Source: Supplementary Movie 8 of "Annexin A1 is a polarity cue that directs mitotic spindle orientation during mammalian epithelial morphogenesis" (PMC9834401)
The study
The authors deplete ANXA1 with siRNA in MCF-10A cells, a non-transformed human mammary epithelial line grown as a 2D culture, and use live and fixed imaging to test whether the protein has any role in cell division.

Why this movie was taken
It is one of several live recordings of microtubules and DNA in cells treated with control or ANXA1 siRNA. This cell was treated with siRNA against ANXA1 (si-ANXA1#1) for 72 h. Microtubules are labelled with SiR-tubulin (green) and DNA with Hoechst 33342 (magenta). Single panel; each frame is a maximum intensity projection of 40 planes 0.6 µm apart, taken on a deconvolution widefield microscope, so depth is flattened. One frame every 2.5 min; the printed clock runs from 0.0 to 110.0 min. Scale bar 5 µm. A matching control-siRNA recording exists as a separate movie and is not shown here.

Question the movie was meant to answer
How do the microtubules and the DNA of a cell treated with ANXA1 siRNA look and behave over time as it goes through division?

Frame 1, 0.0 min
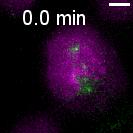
A mammary epithelial cell appears to be entering mitosis, with its microtubules gathered at two separate centres and little interphase network visible around them. In normal division, duplicated centrosomes move apart and nucleate asters. Once the nuclear envelope breaks down, these microtubules capture kinetochores, and motors and chromosome-bound forces bring the chromosomes to a plate midway between the poles. Astral microtubules meanwhile reach the cortex, where dynein complexes pull on them to centre and orient the spindle. The spindle checkpoint delays anaphase until kinetochores are attached. ANXA1 is a membrane-associated protein, so its depletion could plausibly disturb this link between cortex and spindle; the movie tests whether spindle assembly, positioning or chromosome alignment suffers.

Here SiR-tubulin marks two foci roughly 10 µm apart in projection, probably the two centrosomes. One is broad and diffuse, the other compact with a sharper peak, yet their total signal is similar, so the microtubule load looks alike; the broad one may hold more than one nucleating site, or lie at a different depth. Hoechst is diffuse, with its most intense patch between the foci and no plate, which fits late prophase or early prometaphase. The Hoechst haze is too blurred to show whether the envelope is intact. No ANXA1-specific defect can be judged yet.

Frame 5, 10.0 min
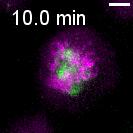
The cell goes from prophase into prometaphase, and its microtubules become organised around more than two foci. The broader SiR-tubulin focus resolves by 5 min into two about 3 µm apart, which are over 4 µm apart by 7.5 min; this looks like a centrosome pair being pushed apart, in other cells largely by kinesin-5. The compact focus over the nucleus, present from the start, looks elongated at 5 min and becomes the strongest by 7.5 min. At 10 min two strong foci about 5 µm apart lie near its place, while the former pair is represented by one clear focus and one weak patch. The two starting foci may therefore each have held more than one microtubule-organising unit, although the foci rearrange too much in this step to be followed with certainty. Acentrosomal clusters are also possible; centriole markers would be needed to tell.

Chromatin condenses slowly at first, becoming clumpy by 7.5 min. By 10 min the Hoechst signal is a smaller, intense, irregular mass, about a third less in area, with microtubules overlapping it, so the nuclear envelope probably broke down in this last step, although projection could also produce overlap. No plate has formed, as expected this early, and transient extra foci can still merge into two poles.

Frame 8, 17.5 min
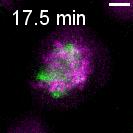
The cell is building a tripolar spindle: instead of merging, its three strong SiR-tubulin foci move apart and persist through 17.5 min. The middle focus moves the most, about 4 µm outward past the chromatin edge, and trails a fan of microtubules back toward the chromosomes. The two outer foci go from about 9 to 11 µm apart. Antiparallel sliding by kinesin-5, pushing on chromosome arms and cortical dynein pulling could all do this, and the movie cannot separate them. The outer pole nearer the middle one keeps its signal throughout, even when chromatin overlies it at 12.5 min. A weak fourth patch of SiR-tubulin stays on the far side of the chromosomes, opposite the middle pole; it could be a poorly nucleating pole that fails to compete, or only the ends of kinetochore fibres.

Chromatin now lies in patches between the poles, with an arc on the side opposite the middle pole and microtubule signal at the centre. This supports envelope breakdown and fits chromosomes being drawn toward several axes, although a prometaphase ring could look similar. No single plate has formed. Whether all three poles contain centrioles, or the extra one results from ANXA1 loss, remains open.

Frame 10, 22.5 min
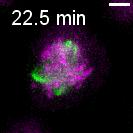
The cell keeps its tripolar spindle while its chromosomes start to align, but along several axes rather than on one plate. The three SiR-tubulin poles neither merge nor disperse. The outermost two stay about 11–12 µm apart, while the middle pole ends slightly farther out and tapers toward the chromosomes, probably through bundling of spindle fibres. By 22.5 min the pole farthest from it shows a second small focus about 2 µm away; seen only once, this could be pole splitting or a fibre bundle in projection.

The chromatin arc opposite the middle pole narrows into a bar reaching beyond the spindle, with other patches between the remaining pole pairs. This fits chromosomes attached to different pole pairs and settling on branched plates, as in other tripolar cells, though projection blurs the geometry. Some chromatin still lies near or outside the two neighbouring poles, so congression looks incomplete. No separation is visible, consistent with a checkpoint delay, but still too early to call prolonged.

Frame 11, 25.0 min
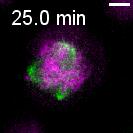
The chromosomes gather further into the middle of the tripolar spindle, while the spindle itself opens into a more even triangle. The middle pole and its nearer neighbour move from about 7 to 9 µm apart in projection. The chromatin that lay beside them mostly clears, leaving one small Hoechst spot outside the middle pole. The long bar opposite has drawn in, and a dense mass now faces the middle pole, continuous with a broad band between the other two. This suggests continued congression by kinetochore motors and arm-pushing forces onto branched plates, although a tilt of the spindle could also reshape the projection.

The second focus at the farthest pole persists, still about 2 µm from the first and now similarly strong. That makes a chance fibre overlap less likely and pole splitting more so, but centriole markers would be needed. The middle pole loses its tight taper and splays, so its fibres may be reorganising or turning in depth. Sister chromatids show no separation.

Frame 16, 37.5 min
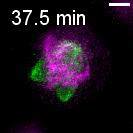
The cell settles into a tripolar metaphase-like state: its three poles hold their spacing while its chromosomes sharpen into branched plates between them. The middle pole and its nearer neighbour stay about 10 µm apart, each about 11–12 µm from the third. From 27.5 min the middle pole's SiR-tubulin fans into a broad cone facing the chromatin, and its neighbour does likewise by 35–37.5 min. This probably reflects kinetochore fibres thickening as attachments mature.

The Hoechst spot outside the middle pole is gone by 27.5 min, so that chromosome probably joined the main mass. By 37.5 min chromatin arms project between the third pole and each of the others, meeting in a dense centre: a rough Y, as expected when kinetochore pairs balance between different pole pairs.

The third pole keeps two SiR-tubulin maxima in most frames, joined by a weaker arc, but they stay about 2–2.5 µm apart and never become separate poles, which weakens my pole-splitting reading. Chromatids have not visibly separated about 27 min after probable envelope breakdown. The matching control cell began anaphase at about that age, so a delay starts to show only if this cell waits longer.

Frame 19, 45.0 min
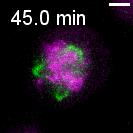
The cell still holds its tripolar spindle, but its chromosomes rearrange without clear anaphase. The two chromatin arms shorten and thicken, and the outer end of one shifts toward a neighbouring pole, so the rough Y is less distinct. The middle pole and its nearer neighbour also draw together, from nearly 10 to about 8–9 µm in projection. This could mean that kinetochores are still adjusting their attachments among three poles, or that the spindle has tilted.

The third pole's two SiR-tubulin maxima stay about 2–3 µm apart, and the arc joining them, about 4 µm long around adjacent chromatin, fills in by 42.5–45 min. The spacing does not grow, so loosened pole focusing or splayed fibres seen at an angle fit better than a pole that is splitting. A small, faint Hoechst patch appears between the other two poles by 40 min and persists, perhaps an unaligned chromosome or part of a third plate arm.

Hoechst also thins near the spindle centre, but no matched chromatin groups move poleward. At about 35 min after probable envelope breakdown the cell has now outlasted the control cell, which entered anaphase after roughly 27 min. Continued checkpoint delay is plausible but unproven.

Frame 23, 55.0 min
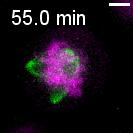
The cell still does not enter anaphase: about 45 min after probable envelope breakdown, its chromosomes regroup around a tripolar spindle whose two nearer poles move apart, from about 8 to 10 µm in projection. Sliding between their microtubules or cortical pulling could drive this, as could a tilt of the spindle.

The faint Hoechst patch between those poles draws close to the main mass by 50 min and is no longer separate at 52.5 min. An unaligned chromosome has therefore probably congressed, a change that a checkpoint delay would allow time for. Chromatin then forms a thick body facing both poles, with a lobe still reaching between the nearer neighbour and the third pole.

The third pole keeps its SiR-tubulin arc through 50 min; the arc then breaks up, leaving two patches about 2–2.5 µm apart, the same spacing as before. Chromatin partly encircles weak microtubule signal there, which fits either loosened focusing or a pole seen nearly end-on. Splitting remains unproven.

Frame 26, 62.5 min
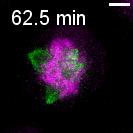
The cell stays in its tripolar, metaphase-like state about 52 min after probable envelope breakdown, and the spindle now turns as a unit. After 57.5 min the middle pole and its nearer neighbour both shift in the same rotational sense, by roughly 15°, and the chromatin lobes and third pole follow. The distance between those two poles changes by less than 1 µm, staying near 11 µm, as a rigid turn would predict. Cortical dynein pulling unequally on astral microtubules could supply this torque, though rotation of the whole cell cannot be excluded.

By 62.5 min the chromatin mass is indented facing the middle pole, whose SiR-tubulin opens into a broad cone with bright edges, probably fibres running to two plate arms. Three chromatin lobes now project between the pole pairs, so the branched plate is clearer again. The third pole's microtubules remain patchy and overlap chromatin, so splitting is still unproven. No chromatin groups move poleward; persistent checkpoint signalling from poorly attached kinetochores is a likely cause.

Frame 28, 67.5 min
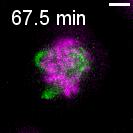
The cell remains in its tripolar, metaphase-like state about 57 min after probable envelope breakdown, while its chromosomes and poles keep readjusting. By 67.5 min the middle pole's broad SiR-tubulin cone has shrunk to a short crescent capping chromatin that now reaches close to the pole, and the two nearer poles approach each other by about 1.5–2 µm. Changing kinetochore attachments, a tilt in depth or partial relaxation of the spindle could each do this.

The chromatin loosens a little: its surface becomes more lobed, and the lobe between the neighbour and the third pole forks at its tip. The mass as a whole spreads no more than it did earlier in metaphase and no group leaves it, so sister separation is not shown; anaphase would also be expected to keep the poles apart. The third pole's microtubules form a broad arc farther out, still overlapping chromatin. Checkpoint delay remains the likeliest state, though nothing here reports it directly.

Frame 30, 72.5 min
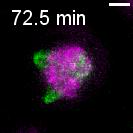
The cell still holds back from anaphase. About 62 min after probable envelope breakdown, its chromosomes draw into one broad, compact mass held among three poles, with the smoothest outline since the spindle formed. The forked lobe closes up. Chromosomes shifting as attachments change, or a spindle tilting in depth, would both fit; cohesin cleavage is irreversible and would have widened gaps instead.

The two nearer poles stop approaching and stay about 10 µm apart, which argues against progressive spindle collapse. Chromatin backs away from the middle pole as its SiR-tubulin crescent reopens into a short, broad cone, suggesting that its kinetochore fibres persist. The lobe opposite shortens and swings toward the third pole, whose microtubules weaken into two patches about 3–4 µm apart, surrounded by chromatin. Loosened focusing or an end-on view remains possible. Continued checkpoint arrest is the likeliest explanation, though unproven without a checkpoint marker.

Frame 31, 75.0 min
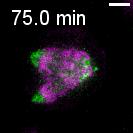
The cell now enters anaphase on its tripolar spindle, about 65 min after probable envelope breakdown, more than twice the roughly 27 min taken by the matching control cell. In one 2.5 min step the compact chromatin mass opens up: one group sits against the middle pole, another against its nearer neighbour, and a third curves around the third pole's microtubules, with weak SiR-tubulin in the gaps. Such a fast, multidirectional change fits checkpoint release, separase cutting cohesin and kinetochore fibres shortening toward three poles.

The third pole also moves farther from the other two, from about 10–11 to 12–13 µm at its broad arc, as expected if antiparallel sliding or cortical pulling elongates the spindle. Tilt alone would not readily open gaps along several axes. A small, discrete SiR-tubulin focus now stands about 2 µm beyond that arc, outside the chromatin. It may be this pole's centrosome, with the arc then made of poorly focused kinetochore fibres rather than of two split poles.

Separation is incomplete: chromatin remains at the centre and in a band between the neighbour and the third pole, perhaps lagging or bridging chromosomes. The checkpoint delay therefore seems to have ended, making a three-way, unequal chromosome distribution likely.

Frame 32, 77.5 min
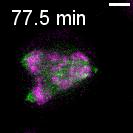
Anaphase is now well supported: the cell pulls its chromosomes apart along several axes, and the separation widens instead of closing up as it did after 67.5 min. The chromatin groups at the middle pole and its nearer neighbour each move about 2–2.5 µm away from the third pole's group, travelling with their poles. Those two poles now lie about 17 µm from the third, up from 13–15 µm, but still only about 9 µm from each other. The spindle therefore elongates mainly along one direction, probably by antiparallel sliding and cortical pulling.

SiR-tubulin weakens at the middle pole and appears in the gaps between chromatin groups, consistent with interpolar bundles forming a central spindle. The band joining the neighbour to the third pole breaks, but several Hoechst clumps stay in mid-spindle and a faint strand links the two nearer groups. These are probably lagging or bridging chromosomes, as merotelic attachments produce in other multipolar cells. The third group remains in two lobes around microtubules, so pole splitting is unresolved.

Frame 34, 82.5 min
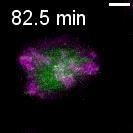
The cell moves into late anaphase: its three chromatin groups reach their poles as the microtubules shift from the poles to the middle. The groups beside the middle pole and its nearer neighbour end about 15 µm from the third group, up from roughly 12 µm, but stay only 7–8 µm from each other. SiR-tubulin dims first at the middle pole, and by 82.5 min all three polar foci are nearly gone while a broad, dense microtubule zone fills the gap. Kinetochore fibres probably shorten and disassemble as falling Cdk1 activity lets PRC1 and kinesins bundle antiparallel microtubules into a central spindle.

Not all the DNA follows. One large Hoechst clump and looser chromatin stay mid-spindle, and a broad, unbroken band of chromatin joins them to the third group, so much of what looks central is still bridged to that pole. A strand also trails from the middle pole's group, and a faint link still joins the two nearer groups. Lagging and bridging chromosomes therefore look likelier than merely late ones.

The third pole showed one small focus beyond its chromatin through 80 min, which weakens the splitting idea. No furrow is evident yet.

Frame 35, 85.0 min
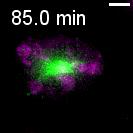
The cell compacts its central spindle, probably as cytokinesis begins. Within 2.5 min the broad microtubule zone, about 10 µm across, condenses into one dense SiR-tubulin body about 8–9 µm long and 4–4.5 µm wide, aligned with the main elongation axis. Bundling by PRC1 and kinesins could do this, and a closing furrow would squeeze the bundles together. No membrane is labelled and the faint cell outline shows no clear notch, so a furrow is only inferred.

The two nearer chromatin groups part from about 7.5 to 9 µm, mainly because the middle pole's group moves outward, and the faint link between them disappears. No comparable dense bundle forms between them, so the cell may cleave chiefly between this pair and the third group, leaving one daughter with two.

The large lagging clump rounds up at the side of the bundle instead of joining a pole, and a thick chromatin bridge still runs from it along the bundle's end to the third group. The clump could become a separate nuclear body. Hoechst dims in the two nearer groups, but neighbouring interphase nuclei have also faded, so this does not by itself show decondensation.

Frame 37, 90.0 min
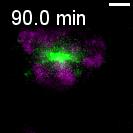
The cell narrows its central spindle further, consistent with cytokinesis progressing while its chromatin enters telophase. The dense SiR-tubulin body thins from about 4.5 to 3 µm and shortens only from about 9 to 7 µm. A contractile ring pressing PRC1- and kinesin-bundled microtubules together would do this, although the cleft itself cannot be seen.

The chromatin bridge between the mid-spindle clump and the third group breaks by 87.5 min, leaving a widening gap, so that group is now free of the centre. Spacing among the three polar groups changes little, so poleward movement has probably ended. Their Hoechst signal becomes softer-edged, which suggests decondensation; its dimming is shared with neighbouring nuclei and probably owes much to bleaching. The third group still has two lobes.

The lagging clump enlarges to about 4.5 µm, rivalling the polar groups, so it could form a nucleus of its own. The bundle's centre moves about 1 µm farther from it, but Hoechst remains continuous from the clump into the bundle, so chromatin probably stays trapped at the division plane.

A weak SiR-tubulin focus strengthens outside the neighbour's group, another shows faintly beside the middle pole's group, and a third lies between the clump and the third group. These may be centrosomes that renucleate microtubules as Cdk1 activity falls.

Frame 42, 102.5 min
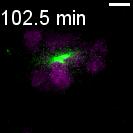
The cell reaches telophase: its chromatin settles into several separate nuclear bodies while the central spindle matures into what is probably a midbody. The SiR-tubulin body thins from about 3 to 2 µm and shortens from about 7 to 5 µm, as expected when a furrow squeezes bundled antiparallel microtubules. The cleft remains unseen. The bundle forks at one end at 102.5 min, which could mean that fibres from more than one pole pair join it, but this appears in one frame only.

Hoechst bodies smooth and round up, fitting decondensation and probable envelope reassembly. The lagging clump grows to about 5 by 6 µm and remains the strongest, supporting a nucleus of its own. It stays in contact with the middle of the bundle and comes to lie against the neighbour's group. The third group's two lobes look increasingly distinct, and looser mid-spindle chromatin persists, so the cell may end multinucleated.

A small SiR-tubulin focus that began beside the middle pole's group drifts about 3–4 µm outward and backward, perhaps a mobile centrosome. The focus outside the neighbour's group moves toward the near end of the bundle by 92.5–97.5 min and then blurs into its haze. Separated centrioles roam in this way in MCF-10A telophase (PMC2893098). The focus near the third group fades.

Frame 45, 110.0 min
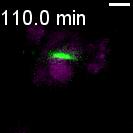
The cell ends the recording in late telophase, with several separate nuclear bodies and an uncut central microtubule bundle, probably a midbody. The fork seen at 102.5 min is gone by 105 min, so it gives little support for fibres joining from another pole pair. The SiR-tubulin bundle stays about 1.5 µm thick and 5 µm long and then swings by roughly 20° in the last step. This suggests that the forming daughters shift or pull unequally on the bridge, although its tilt in depth may have changed.

The lagging clump rounds into a smooth body about 5 µm wide, as expected of a decondensing nucleus, and still touches the middle of the bundle; the third group remains in two parts. Chromatin at the division plane delays abscission in other cells through Aurora B (PMC8699595), so this bridge may not be cut on time.

The outlying SiR-tubulin focus is lost near the edge of the field, so it may only have left view. A weak focus a few micrometres from the bundle's end from 105 min lies where the focus from the neighbour's pole was last followed. It could be a centrosome that has moved to the bridge, as seen in 3 of 11 MCF-10A cells in another study (PMC2893098).

Tripolar division and missegregation are well supported, but the final cell number and any role of ANXA1 loss cannot be settled from this one cell without membrane labelling.

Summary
A dividing cell normally builds a bipolar spindle, aligns its chromosomes on one plate and, once the checkpoint is satisfied, cuts cohesin to pull sister chromatids to two poles. This cell instead built three poles. SiR-tubulin resolved three foci by 5–7.5 min, the nuclear envelope probably broke down near 10 min, and by 17.5 min three strong poles had spread into a lasting tripolar spindle, with a weak fourth patch opposite. Chromosomes settled into branched plates by about 37.5 min, then shifted for over half an hour, probably under a checkpoint delay, without parting. Anaphase began around 75 min, moving three chromatin groups outward and leaving a large clump mid-spindle, bridged to the third group until about 85 min. Polar microtubules faded as a central spindle formed by 82.5 min; it condensed by 85 min and thinned into a probable midbody. By 110 min, Hoechst showed several separate, rounded bodies, probably nuclei, the largest touching an uncut bundle.

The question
The movie answers the descriptive question clearly for this one cell. Its microtubules form a persistent tripolar spindle (17.5–72.5 min), its chromosomes align on branched plates (37.5, 62.5 min), and anaphase comes late and multipolar, about 65 min after probable envelope breakdown (75–77.5 min). DNA lags and bridges between the poles (82.5–85 min), and division ends with several nuclear bodies of unequal size and a narrow central bundle (102.5–110 min). The matching control cell kept a bipolar spindle and one plate, began anaphase roughly 27 min after envelope breakdown and left two clean chromatin groups. Two other cells given the same siRNA differed from this one: one divided on a bipolar spindle after about 25 min with chromatin bridges, and one showed no anaphase by 137.5 min. Delay and extra poles are therefore not uniform, and single cells without a rescue cannot show that ANXA1 loss caused them. Related work reports that ANXA1 at the membrane is needed to place LGN at the lateral cortex (PMC10729819), which bears on spindle orientation more directly than on pole number. Centriole number, membrane ingression and the final number of daughters stay unresolved.

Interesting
Extra microtubule foci appeared before probable envelope breakdown: one starting focus resolved into two (5 min), and by 10 min the other may have too, leaving three strong sites and one weak. This hints at extra centrosomes or early centriole separation rather than later fragmentation of a spindle pole. Confidence is low to moderate; live centrin and pericentrin markers, with centriole counts before mitosis, would test it.

The lagging clump became the largest and strongest nuclear body (85–110 min) and stayed in contact with the central bundle. Merotelic attachments, which are more frequent in multipolar than in bipolar prometaphases of colorectal cancer cells (PMC2719800), could have stranded many chromosomes there. I am fairly confident of the clump, not of its cause. CENP-A, lamin B1 and nuclear-import reporters would test its attachment and its envelope.

The spindle divided mainly along one axis: two poles stayed about 9 µm apart during early anaphase while the third moved away (77.5 min), and one dense bundle formed (85 min). One furrow may therefore dominate, giving a daughter with two chromatin groups, or cytokinesis may fail, as it did in 40–67% of multipolar divisions in those cancer cells. Confidence is moderate; membrane, PRC1 and RhoA reporters with longer imaging would tell.

